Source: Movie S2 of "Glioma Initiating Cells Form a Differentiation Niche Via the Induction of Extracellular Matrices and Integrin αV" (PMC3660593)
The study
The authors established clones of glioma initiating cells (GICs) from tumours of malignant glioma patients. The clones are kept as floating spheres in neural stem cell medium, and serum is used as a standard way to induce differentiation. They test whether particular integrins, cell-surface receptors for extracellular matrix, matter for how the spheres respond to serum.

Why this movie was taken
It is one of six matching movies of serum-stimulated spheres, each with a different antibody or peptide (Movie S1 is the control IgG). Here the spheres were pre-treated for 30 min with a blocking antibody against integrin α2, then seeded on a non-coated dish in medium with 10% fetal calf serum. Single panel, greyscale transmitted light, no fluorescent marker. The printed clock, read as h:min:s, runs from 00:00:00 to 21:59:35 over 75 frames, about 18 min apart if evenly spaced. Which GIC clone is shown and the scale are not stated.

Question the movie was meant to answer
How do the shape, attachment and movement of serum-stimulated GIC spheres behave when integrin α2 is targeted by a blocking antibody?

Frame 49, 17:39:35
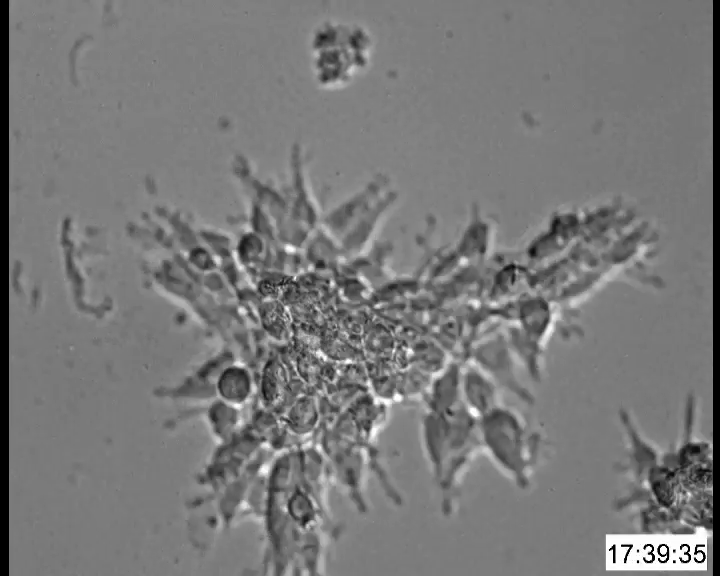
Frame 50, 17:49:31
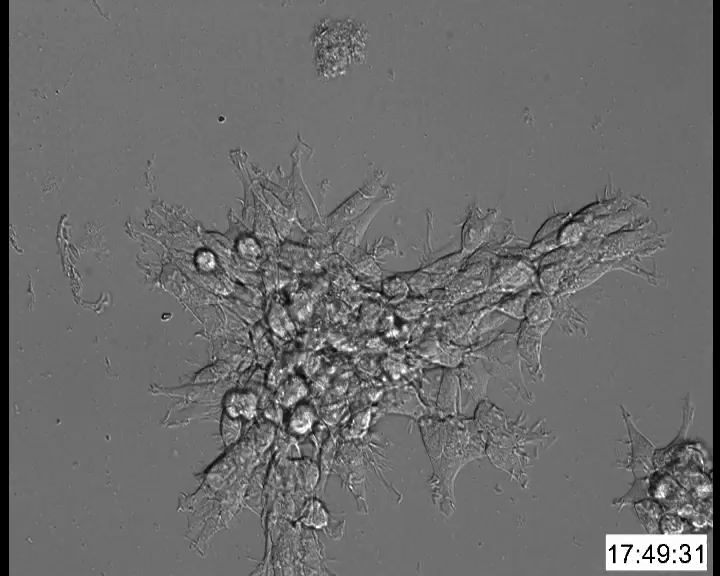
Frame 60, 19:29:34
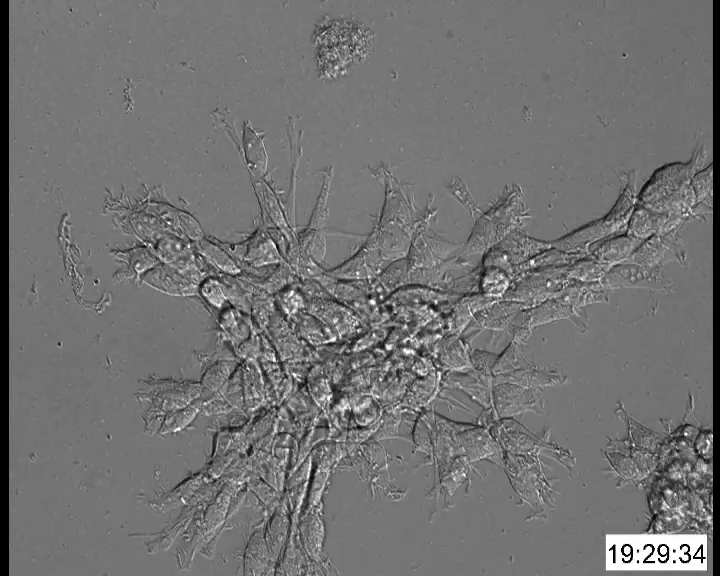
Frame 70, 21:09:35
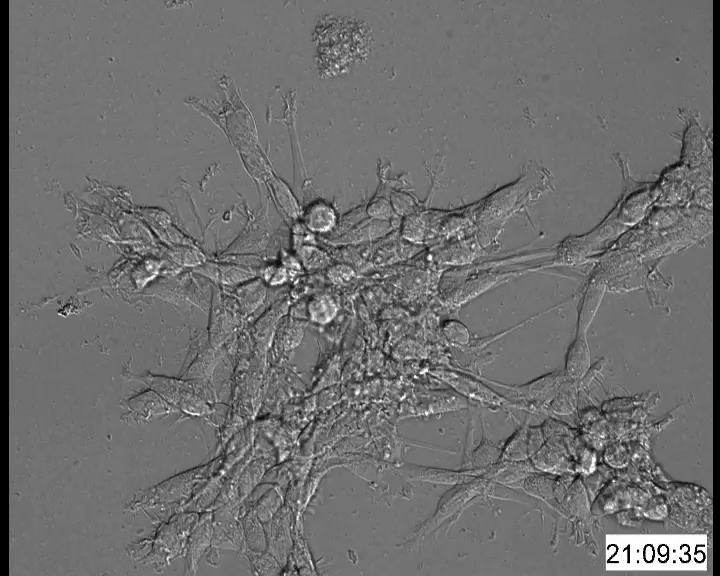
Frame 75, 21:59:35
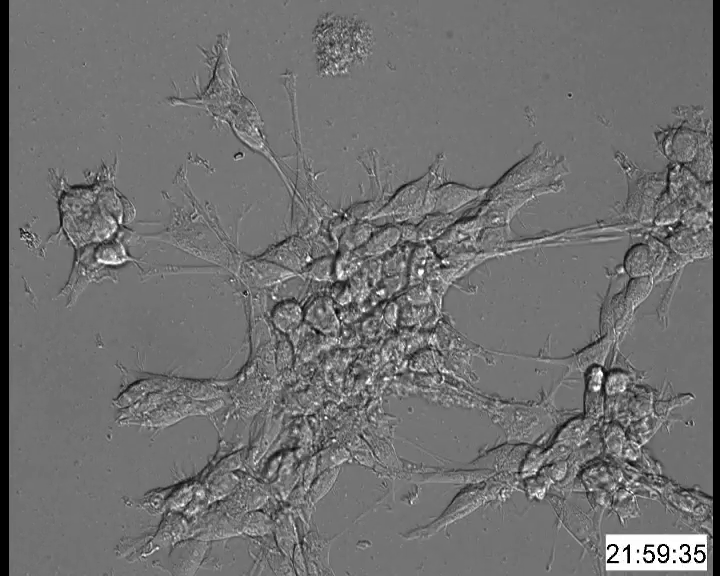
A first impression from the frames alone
A spread group re-compacts into a small spiky cluster at the periphery. Seen: the sheet at the end of this arm gathers between about 21:39 and 21:59 into a compact, bumpy clump, still joined to the network by fine strands. This reverses the mound-to-sheet direction of the previous ten hours. The core also thickens at about the same time. Inference: this resembles local dewetting, with cell-cell tension briefly exceeding adhesion to the dish, and could seed a secondary sphere away from the parent. Loss of grip, rounding of several cells for division, or early damage could look similar. The movie ends before the outcome is known.

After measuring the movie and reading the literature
Spread tumour cells bunch into a clump
In one event in one movie, about five flattened brain-tumour cells at the tip of an arm let go at the rear and balled up at the arm's far end within 20 to 30 minutes, still linked by thin strands; the cause is untested, and milder bunching was seen in two of five other movies.

What cannot be tested comes first: this movie has no measure of force, adhesion or viability and stops at 21:59, so the cause and the fate of the clump are unknown. The event itself is one clump, at one of about six arms, in one movie.

When these glioma spheres meet serum they flatten and send out multicellular arms. Late in Movie S2 the tip of the upper-left arm does the opposite. At 21:29 it is a flat fan tied to the core by a broad band and a taut cell cable. By 21:39 the cable has gone from the tip side; by 21:49 about five cells form a bumpy ball; at 21:59 it bristles with filopodia and hangs on two or three thin strands. Hand outlines give a 46% area fall at 21:49, easing to 39% at the last frame, and relief rises then partly falls. The link at one position narrows from 80 to 16 pixels. Whole-arm masks showed little change because they include bridge and debris. Focus, drift and repeated frames do not explain it.

The group moves away from the core: its rear lets go while its distal hold remains. I read this as rear detachment with contraction onto the distal end. Loss of the link and rounding begin in the same ten-minute step, so which caused which is open. Local dewetting is a fair description but an untested mechanism. Mitosis or death of the whole group fits poorly, without markers to exclude either.

It may not be lasting. In the same movie another tip bunched at 16:00-16:10 and had elongated again by 16:40-17:00. Milder bunching appears in two of five other movies, control IgG (partly out of frame) and control peptide. The full clump appears in none of the five; one showed nothing and two never spread. Integrin alpha2 specificity is therefore unsupported, though one movie cannot exclude it.

The passages read in the paper do not mention the event. Its Figure S3 shows a close look-alike under anti-beta1 and a milder bulb under control IgG, two of five rows, as stills; Figure 3D shows no obvious clump. The nearest opened paper, PMC8514103, reports sheet-to-aggregate active dewetting in RAS-expressing epithelial islands. What is left as new is a short time course of one such event at a glioma arm tip. Imaging control spheres past 24 hours would show whether clumps respread or separate.

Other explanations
1. Lasting local dewetting, cell-cell tension exceeding grip on the dish; overlaps mechanistically with the best explanation. For: area fall, relief rise, smooth shared outline at frame 75. Against: distal hold kept, 1 of about 6 arms, area rises again at frame 75, an earlier bunched tip respread. About 20%. Needs traction and adhesion imaging; cannot be run.
2. Antibody-related loss of grip. For: the only full clump among 6 movies is the alpha2 one. Against: milder forms in control IgG and control peptide, look-alike under anti-beta1. n=1 cannot decide. About 7%.
3. Damage or death. Against: no blebbing or fragmentation, filopodia present. No viability marker, so untested. About 5%.
4. Group of mitoses. For: bright round cells, one at this tip from frame 64. Against: joined, bumpy, filopodia-bearing cells, no daughter pairs seen at this tip. No DNA marker. About 4% for the whole clump; one dividing cell not excluded.
5. Debris strip taken up by this tip at frames 66-69 as a trigger: about 3%, timing only.
6. Focus, drift or display artefact: about 1%.

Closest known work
Nearest opened: PMC8514103 (passages). RAS-expressing MCF10A islands turn abruptly from flat sheet to compact 3D aggregate through reduced matrix adhesion and raised tension ('active dewetting'), prevented by ROCK or myosin II inhibition. Same: sheet-to-ball change. Differs: whole confined epithelial islands with forces measured; here one group of about five glioma cells gathering outward at an arm tip, no forces.
PMC3660593 (source; passages and Figs 3, S3 opened): similar clumps as stills, no time course or comment.
PMC12410839 (passages): cells rupture from invading strands in microchannels, mostly singly, some groups of about 20. Differs: here separation is incomplete.
PMC9184589 and PMC11285874: search abstracts only, not opened.
Left as new: a 10-minute-step record of one such event at a glioma arm tip. No matching glioma report came up in 7 searches of openly licensed papers (26-28, 33-36), which is weak evidence of absence.

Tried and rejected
Threshold-mask area and total area of the finer mask did not show the compaction clearly; they merge bridge, debris and clump, so the claim rests on the images, the x=160 width and hand outlines. Recoil toward the core rejected: centroid moves outward. Focus, drift and repeated frames rejected. Alpha2 specificity not supported, not excluded. The right-hand compact mass rejected as a second example: it is a separate small sphere that arrived by 10:30 and joined the network. The order of link loss and rounding could not be resolved at 10 min steps.

